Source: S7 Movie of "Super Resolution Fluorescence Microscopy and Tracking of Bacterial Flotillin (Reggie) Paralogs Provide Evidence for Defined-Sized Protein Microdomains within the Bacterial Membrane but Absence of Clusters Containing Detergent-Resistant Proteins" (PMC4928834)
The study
The authors use super-resolution microscopy, time-lapse imaging and particle tracking in the rod-shaped bacterium Bacillus subtilis to examine how the flotillins FloA and FloT, and other membrane proteins found in the detergent-resistant fraction, are arranged and move in the membrane of live cells.

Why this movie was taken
It is one of a set of dual-colour time lapses, each pairing a flotillin with another protein. Late exponentially growing cells express FloT-CFP (a flotillin) from the ectopic amy locus and FtsH-YFP (a membrane protease) from its original gene locus. The single panel overlays red and green fluorescence on a grey transmitted-light image of the cells. The caption does not say which colour is which; in a related figure of the paper FtsH-YFP is green and the flotillin-CFP (FloA) is red, so the same assignment is likely here but not certain. Frames are 200 ms apart, played at 6 frames/s; 20 frames. No clock or scale bar is visible.

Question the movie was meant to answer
How do the FloT and FtsH signals behave over time, in position and movement, relative to each other?

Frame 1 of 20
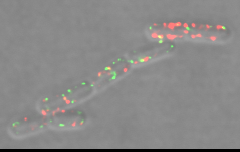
These *Bacillus subtilis* rods each carry two tagged membrane proteins that sit in separate clusters for the most part, with only a few places where they meet. FloT is a flotillin: it is held in the plasma membrane by a hairpin loop facing the cytoplasm and assembles into large oligomers (PMC4312047) thought to influence membrane organisation and fluidity. FtsH is a membrane-anchored, ATP-driven protease, known to form hexamers that extract and degrade membrane and regulatory proteins. Earlier work found that FtsH interacts with flotillins and proposed shared raft-like domains (PMC4409396). If so, the two should sit together and travel together; if they only meet by chance, overlaps should soon dissolve.

Taking the likely channel assignment, FloT and FtsH form discrete foci, many along the cell flanks, as expected for membrane proteins seen edge-on. FtsH also sits near several poles and cell junctions, possibly including division sites. A few foci overlap or touch, but the optical blur could merge neighbours that are not bound, so one frame cannot show association.

FloT differs strongly between cells. The bright rod beside the chain is a pair of cells, with a faint boundary between them in transmitted light, and each holds about two to nine times the FloT signal of a chain cell, in larger assemblies. This probably reflects uneven expression from the ectopic locus. FtsH stays sparse in that pair, with three or four foci per cell, so abundant FloT does not visibly bring more FtsH into clusters.

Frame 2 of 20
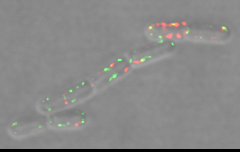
FloT signal halves across the field within 200 ms while FtsH signal hardly changes, so the two proteins do not appear as one fixed complex, but much of this step is loss of FloT signal rather than movement. About three quarters of FtsH foci stay near their earlier places. In the second cell from the upper end of the chain, a FloT focus that overlapped FtsH on the flank now lies apart from it. In the bright pair, FtsH remains on the lower flank where its FloT partner has gone. Other contacts persist, as at the pair's far pole, or newly appear, as at its opposite pole. Lateral diffusion could explain this, though foci cannot be tracked with certainty across such a step.

FloT signal drops most in the far cell of the bright pair, by over four fifths, and in the lower chain cells and lowest pair, but less in the near bright cell, where clipping of the brightest assemblies may hide some loss. FtsH now forms an arc at the boundary between the two bright cells, as expected for protein in a septum. Degradation seems too slow for this loss, and defocus should have dimmed FtsH too; bleaching of the FloT label is likelier, so part of the lost overlap may not be true separation.

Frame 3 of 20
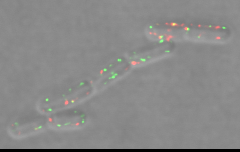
FloT keeps redistributing while several FtsH clusters hold their places, so contacts between them form and break within 200 ms. At both outer poles of the bright cell pair, FtsH remains but its overlapping FloT is gone. In the upper chain cell, FloT now lies closer to the cell junction and clear of the FtsH cluster it touched. New contacts appear too, as in the third cell down the chain, where a small FloT signal now coincides with FtsH on the flank. One overlap in the bright cell persists, which could be real association or chance.

FtsH is not simply anchored: its arc at the septum has shrunk to a focus beside FloT, and some polar foci have gone, probably by diffusion or leaving the focal plane.

FloT returns slightly in the dimmed half of the bright pair, to about a quarter of its starting signal, while it halves in the other. Total FloT signal falls again, to about a third of the start, so bleaching remains the main explanation for the decline. The small recovery shows that weak FloT clusters also move in and out of detection, so apparent losses remain uncertain.

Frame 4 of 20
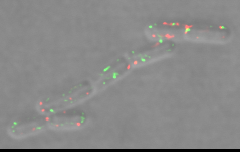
FloT and FtsH keep exchanging neighbours, and most contacts last only a frame or two, as expected if clusters meet by chance in a crowded membrane. The overlap that formed in the third chain cell has already gone. On the lower flank of the bright cell, FtsH is left as a faint streak without FloT. On the opposite flank, FtsH holds its place while FloT now lies mostly to either side, weakening the contact I had called persistent. New meetings occur too: FloT now abuts FtsH at the far pole of the bright pair.

The septum is the exception. FloT spreads into a branched patch around FtsH there, and their overlap grows. Binding is possible, but two membranes in a narrow space could also crowd unrelated clusters together.

Some FloT is slow: foci persist near the upper chain junction and at the end of the lowest pair, and a larger patch persists in the bright cell. FtsH is still the steadier protein overall: about 70% of its foci, but only about 40% of FloT foci, have a successor at nearly the same place 200 ms later. Both therefore mix lingering and fleeting clusters, in different proportions.

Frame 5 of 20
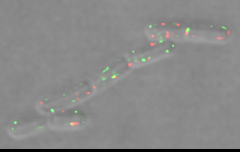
FloT again changes its distribution faster than the more stable FtsH clusters, and this now includes the septum. There FtsH stays put while the branched FloT patch shrinks to a focus, leaving only a narrow shared edge. That weakens the case I made for growing association at this site, though the two still touch.

At the far pole of the bright pair, FloT no longer overlaps FtsH, which stretches into an arc along the membrane. FloT appears at the pole tip and opposite flank instead, but whether it is the same protein cannot be told. New overlaps form with FtsH in the second chain cell and in one cell of the lowest pair.

In that lowest cell, the slow FloT stays near the outer pole but lengthens toward mid-cell, meeting FtsH at its inner end. At the upper chain junction, two FloT foci give way to one between them, through merging or loss of one. Lateral diffusion with chance encounters could explain much of this. Weak FloT foci crossing the detection limit probably add to the apparent turnover, because FloT clusters expressed from the native gene stay largely in place over 400 ms steps in the same study.

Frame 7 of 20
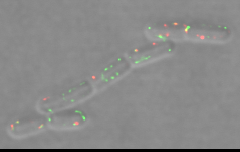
FloT and FtsH keep meeting for only a frame or so at most sites, even where each protein lingers. At the septum both stay side by side throughout, yet their overlap vanishes and then returns, so closeness there is more lasting than true coincidence. In the lowest pair, FloT holds its place near one outer pole while FtsH overlaps it, disappears and then abuts it again. This FloT contracts from an elongated cluster to a compact one, so single assemblies can last several frames while changing shape.

In the neighbouring cell, FloT appears beside FtsH already present near both ends, whereas the second chain cell loses its overlap and keeps FtsH alone along both flanks.

In the far bright cell, polar FloT gives way to a focus about a cell width away within 200 ms. That is probably too fast for one large oligomer to diffuse, so a different cluster likely came into focus or became detectable. Chance contact remains the simplest reading.

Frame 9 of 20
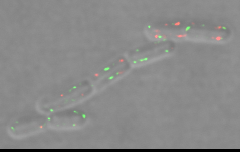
FloT leaves the presumed septum while FtsH stays, so even their longest-lasting contact is not a stable complex. They still overlap there 200 ms into this interval, but by its end FtsH forms a short bar without FloT. FloT lies instead on the lower flank, stretched toward the septum; it was already there before the overlap ended, so it need not be the same protein. My suggestion of lasting closeness at this site now looks weaker.

In the same cell, FloT overlaps FtsH near the lower flank, then lies mainly on the opposite, poleward side of it. In the lowest pair, the FloT that lingered near one outer pole shrinks and vanishes, leaving FtsH behind.

FtsH also reorganises: in the second chain cell, many small foci give way to a larger cluster on each flank, through coalescence or changing focus. FloT persists near that cell's lower end, away from FtsH. Independent, patchy mobility with chance meetings fits best.

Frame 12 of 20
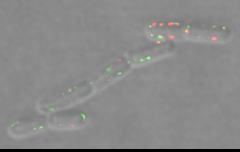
FloT returns to the presumed septum and meets FtsH there twice, so this site favours repeated encounters rather than one stable complex. FtsH stays at the septum throughout: FloT overlaps it, then lies end to end with it, then overlaps again. My last note underplayed this recurring closeness, though crowding between two septal membranes could produce it without binding.

On the bright cell's lower flank, FtsH barely moves while FloT switches from its poleward to its septal side, separates, and ends up touching it again. FloT also lines the opposite flank as a row of foci with FtsH between two of them. Near the far pole, FloT almost vanishes from the lower flank and then returns, so changing focus or detection probably contributes.

Another overlap forms where the bright and upper chain cells touch, but the two proteins there could belong to different cells. In the lowest pair, polar FtsH spreads from a focus into an arc without FloT, consistent with independent rearrangement.

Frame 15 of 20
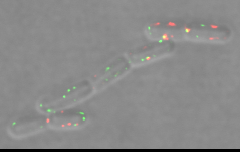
FloT and FtsH now share a few longer contacts, though most of their clusters remain apart. In the upper chain cell, FloT appears at an FtsH focus on the lower flank within 200 ms and the two still overlap 400 ms later, so my statement that contacts last a frame or so was too general. FloT is scarce there, which makes crowding a weaker explanation; transient binding or a shared slow region is possible, but so is chance.

At the septum, the proteins separate end to end, then overlap for two successive frames. On the bright cell's lower flank, FtsH first abuts FloT and then coincides with it, while contact at the nearby pole dissolves within 200 ms.

In the lowest pair, FloT newly occupies the cell junction without FtsH, whose polar arc resolves into foci. In the third chain cell, three FtsH foci give way to one and then reappear near their former places, favouring detection fluctuations over the coalescence I suggested elsewhere.

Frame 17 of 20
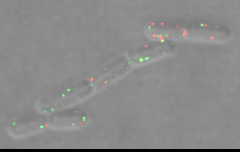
FtsH can outlast its contact with FloT, and the longer contact in the upper chain cell now comes apart. Two neighbouring FtsH foci hold their places on that cell's lower flank: FloT first overlaps one, then lies mainly between them, and 400 ms later only the other shows overlap. One FloT cluster may have slid a few hundred nanometres along the membrane, but a second FloT focus appeared nearby, so a swap is equally possible. Either way, a transient encounter fits better than stable binding.

At the septum the roles reverse. FloT shrinks beside an FtsH bar, then spreads into a branched patch while FtsH dwindles to faint traces; whether FtsH left or only became undetectable cannot be told from this step. On the bright cell's lower flank, FloT almost disappears and returns within 400 ms, with FtsH present throughout but broken into weaker foci.

This FloT loss is part of a wider one: FloT signal falls by about half across the field in the first 200 ms and then partly returns, while total FtsH signal barely changes. A focus shift should have dimmed both, so unstable detection of weak FloT probably contributes more than movement.

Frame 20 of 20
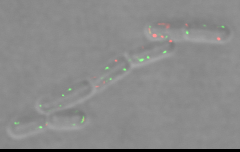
FtsH outlasts detectable FloT at the main sites where they meet, as expected if separate clusters encounter each other briefly, although fading FloT label also ends contacts. On the upper chain cell's lower flank, FtsH keeps two foci throughout. FloT sits against one, partly overlaps it 200 ms later, then is gone by the next frame. Repeated contact here could mean weak affinity or a shared slow region, but not a stable complex.

At the septum, FtsH is back as a compact focus within 200 ms and stays, so its dwindling was probably a detection or focus fluctuation. FloT disappears there, returns to abut FtsH, then leaves only a focus at the nearby flank.

FloT can also linger: it stays at the lowest pair's junction for all 600 ms, though faintly at the end, with FtsH mostly apart. Slight new overlaps at two outer poles, in the bright cell and the lowest pair, end the movie untested. Over 3.8 s, about a tenth of FloT area overlaps FtsH of the same moment, no more than overlaps FtsH from neighbouring moments. Clusters using some of the same membrane regions without moving together fit best.

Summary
FloT, a flotillin scaffold, and FtsH, a membrane protease, form mostly separate clusters in the *B. subtilis* membrane. At 0 s FloT fills the bright cell pair with large assemblies but is sparser in the chain, while FtsH forms small foci along flanks, poles and junctions. FloT signal halves within 200 ms in the field as a whole, falls to about a third by 0.6 s and to about an eighth by 3.8 s, with a partial rebound in the bright pair around 2.2–2.8 s. FtsH signal declines steadily to under half. Bleaching, mainly of the FloT label, is the likeliest cause, with unstable detection of weak clusters added to movement.

FtsH keeps its sites: about 70% of its foci are found at nearly the same place 200 ms later, against about 40% for FloT. At the bright pair's septum, FloT overlaps it at 0.6 and 1.2–1.4 s, is gone by 1.6 s, overlaps again at intervals until 2.8 s and has left by 3.8 s. In the upper chain cell, FloT joins a standing FtsH focus for about 400 ms around 2.4–2.8 s, then shifts between two foci and disappears while both FtsH foci remain.

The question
The movie answers the question partly. FloT and FtsH are mostly apart, overlap only briefly, and do not travel as stable pairs. About a tenth of FloT area overlaps FtsH in the same frame, and the same fraction overlaps FtsH from frames 200–800 ms away. The meetings therefore show no sign of moving together; they need only FloT visiting regions where FtsH habitually sits. On the second chain cell's upper flank, FtsH stands almost without FloT from frame 4 to the end, and overlap at the septum ends with FtsH alone at frame 20.

FloT appears more changeable, but its mobility is probably overstated. In the study's movie of FloT-YFP from the native gene, clusters stay largely in place over 400 ms steps. Weak CFP signal near the display cut-off, expression from a second locus, or a reversed channel assignment could account for the difference. Weak or transient binding remains possible: blur can create false overlap, while bleaching, lost detection and any delay between channels can hide real overlap. Reliable tracks are still needed.

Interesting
1. FtsH repeatedly occupies the septum (most frames, with a one-frame dip at frame 17), the bright pair's outer pole (every frame) and one outer pole of the lowest pair. This could reflect retention by division proteins or curved membrane. The recurrence is clear; the cause is unknown. Tracking FtsH with a septal marker, and after blocking division, would test it.

2. FtsH also holds places on straight flanks: one in the upper chain cell in all 20 frames, one in the second cell in nearly all, and others in the third cell in most. Poles and septa are thus not required. The foci may be confined by local membrane or wall-linked structures, or may exchange molecules at fixed sites. Single-molecule tracking and photobleaching recovery, with and without disrupted wall synthesis, could distinguish these.

3. The bright pair carries about two to nine times as much FloT per cell as its neighbours at frame 1, without more FtsH clusters. Expression noise or different physiological states could explain this; FloT dose may not control FtsH clustering. With one bright pair, confidence is low. Titrating FloT and measuring FtsH clustering and total amount across many cells would test it.

